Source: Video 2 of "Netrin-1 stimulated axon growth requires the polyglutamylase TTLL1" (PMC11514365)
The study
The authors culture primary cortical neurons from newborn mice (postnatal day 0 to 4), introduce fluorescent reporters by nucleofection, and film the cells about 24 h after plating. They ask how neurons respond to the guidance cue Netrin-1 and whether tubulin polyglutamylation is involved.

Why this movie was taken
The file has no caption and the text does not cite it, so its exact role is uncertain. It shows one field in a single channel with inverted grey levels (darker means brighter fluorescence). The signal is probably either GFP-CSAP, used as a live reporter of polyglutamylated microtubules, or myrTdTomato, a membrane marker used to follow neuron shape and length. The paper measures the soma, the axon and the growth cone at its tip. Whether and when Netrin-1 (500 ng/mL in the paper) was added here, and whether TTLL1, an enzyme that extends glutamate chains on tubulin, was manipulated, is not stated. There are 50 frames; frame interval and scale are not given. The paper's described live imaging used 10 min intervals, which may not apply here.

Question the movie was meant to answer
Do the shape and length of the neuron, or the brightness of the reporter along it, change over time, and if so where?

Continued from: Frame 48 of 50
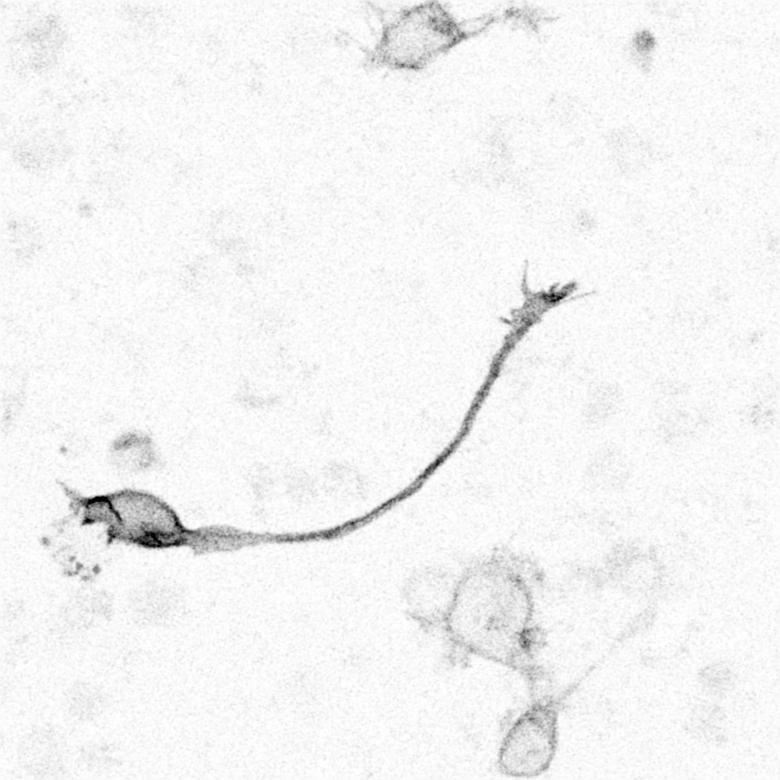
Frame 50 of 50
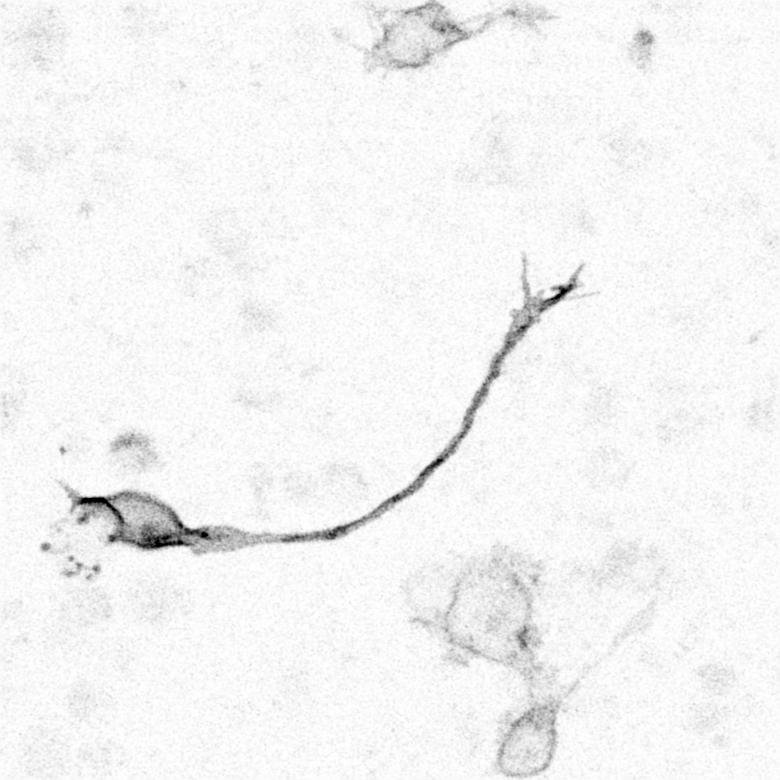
The growth cone ends the movie still exploring, but on a smaller scale. It withdraws the short spikes on its flanks and narrows its palm into a slim, dense arm, which briefly loops around a pale gap before extending a longer forward spike. The side filopodium also reaches slightly farther. Actin bundles are probably lengthening at a few sites while ruffled membrane folds into the arm. The neck has not advanced, so this is not axon elongation.

The soma's dense loop smooths into a continuous arch cupping the punctate body. Membrane tension or adhesion there may be rounding the fold; engulfment remains unproven.

A dense spot appears at the axon base in the last frame, and patches re-emerge along the shaft. These could be vesicles or small swellings, but transport cannot be traced.

Overall, individual protrusions and folds came and went, but the cone did not return to its earlier size: its area is now roughly 40% below its mid-movie peak, and its total reporter is about half the starting value, against a loss of about 13% in neighbouring cells. Bleaching alone therefore does not explain the decline; the cone has probably withdrawn membrane, with some contribution from focus possible. The axon did not grow. The outlined somata and filopodia favour myrTdTomato, so polyglutamylation and any Netrin-1 response remain untested.

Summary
This cortical neuron spent the movie probing its surroundings without building new axon. In growth cones generally, actin polymerization extends filopodia and lamellae, retrograde flow pulls them back, and weak adhesion lets the two cancel out (PMC6225807). Here that cycle ran repeatedly: the cone split its lamella by frame 4, reopened a fan by frame 7, thinned it by frame 9, compacted into a palm by frame 20 and made straight forward spikes by frame 27. It condensed again by frame 36, spread by frame 44 and ended as a slim arm with a fine spike at frame 50. No single shape lasted, but under the cycling ran a slow loss: cone area fell roughly 40% from its peak near frame 18, and its forward reach dropped after frame 30. The neck stayed in place, so adhesion or microtubule advance may have been limiting. The soma folded and refilled its border beside a punctate body throughout: folded at the start, filled near frames 23–26, withdrawn at 28–33, filled at 35–36, folded at 38–41, filled at 43–45 and folded again at the end.

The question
The movie answers partly. Neuron shape changes, mostly at the growth cone (frames 1, 9, 27, 39 and 50) and the soma's rear border (frames 27, 39 and 50). Axon length does not change measurably; the small late displacement is shared by neighbouring cells, so it is stage drift. Reporter brightness falls most at the tip: the cone ends with about half its starting signal and the neck with about three quarters, while neighbouring cells lose about 13%, so bleaching is not the whole story. The outlined somata favour myrTdTomato, so this probably reflects membrane leaving or thinning at the tip, with some effect of focus possible. The study's companion recording shows the same neuron, with the same axon, in a shifted field. It probably comes first, because its last frames match this movie's first frames best and its reporter is brighter; there the cone is broader, veiled and much denser. The two may be a before-and-after pair, but nothing states what was added between them. Polyglutamylation and Netrin-1 effects therefore cannot be judged without marker identity, addition time and untreated controls.

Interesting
First, the dense swelling in the distal shaft (frame 9) slips slightly, then holds at the bend through frame 39, including frame 27. Its reporter then leaves within about five frames for a place about a sixth of the axon's length nearer the soma, where denser signal remains at frame 50. It could be a release of stalled membrane or organelles into retrograde movement, or loss in one place and accumulation in another. I am fairly sure of the pause and the shift, unsure of continuity. Faster imaging with endosome or mitochondrial markers and dynein inhibition would test this.

Second, the soma repeatedly forms and loses a rim cupping the punctate body (frames 39 and 50), and it already bordered that body in the companion recording. This could be adhesion to, or attempted uptake of, a dying neighbour's debris; the body never goes inside, which makes repeated contact likelier than uptake. The fold is clear; its purpose is a guess. Z-stacks with annexin V and an acidity-sensitive dye could distinguish contact from uptake.

Third, a side filopodium stays at the same neck site throughout while other spikes turn over, and a process stands there at the end of the companion recording too. It grows until about frame 14–20, forks, then shortens to less than its starting length without disappearing. It may mark a stable adhesion or a future branch point; in older embryonic mouse cortical neurons, Netrin-1 promotes filopodia along the shaft and branching rather than outgrowth (PMC5645936), though nothing shows that cue acting here. I am fairly sure of its persistence, not its fate. Paxillin, actin and EB3 reporters, with longer filming, would test this.

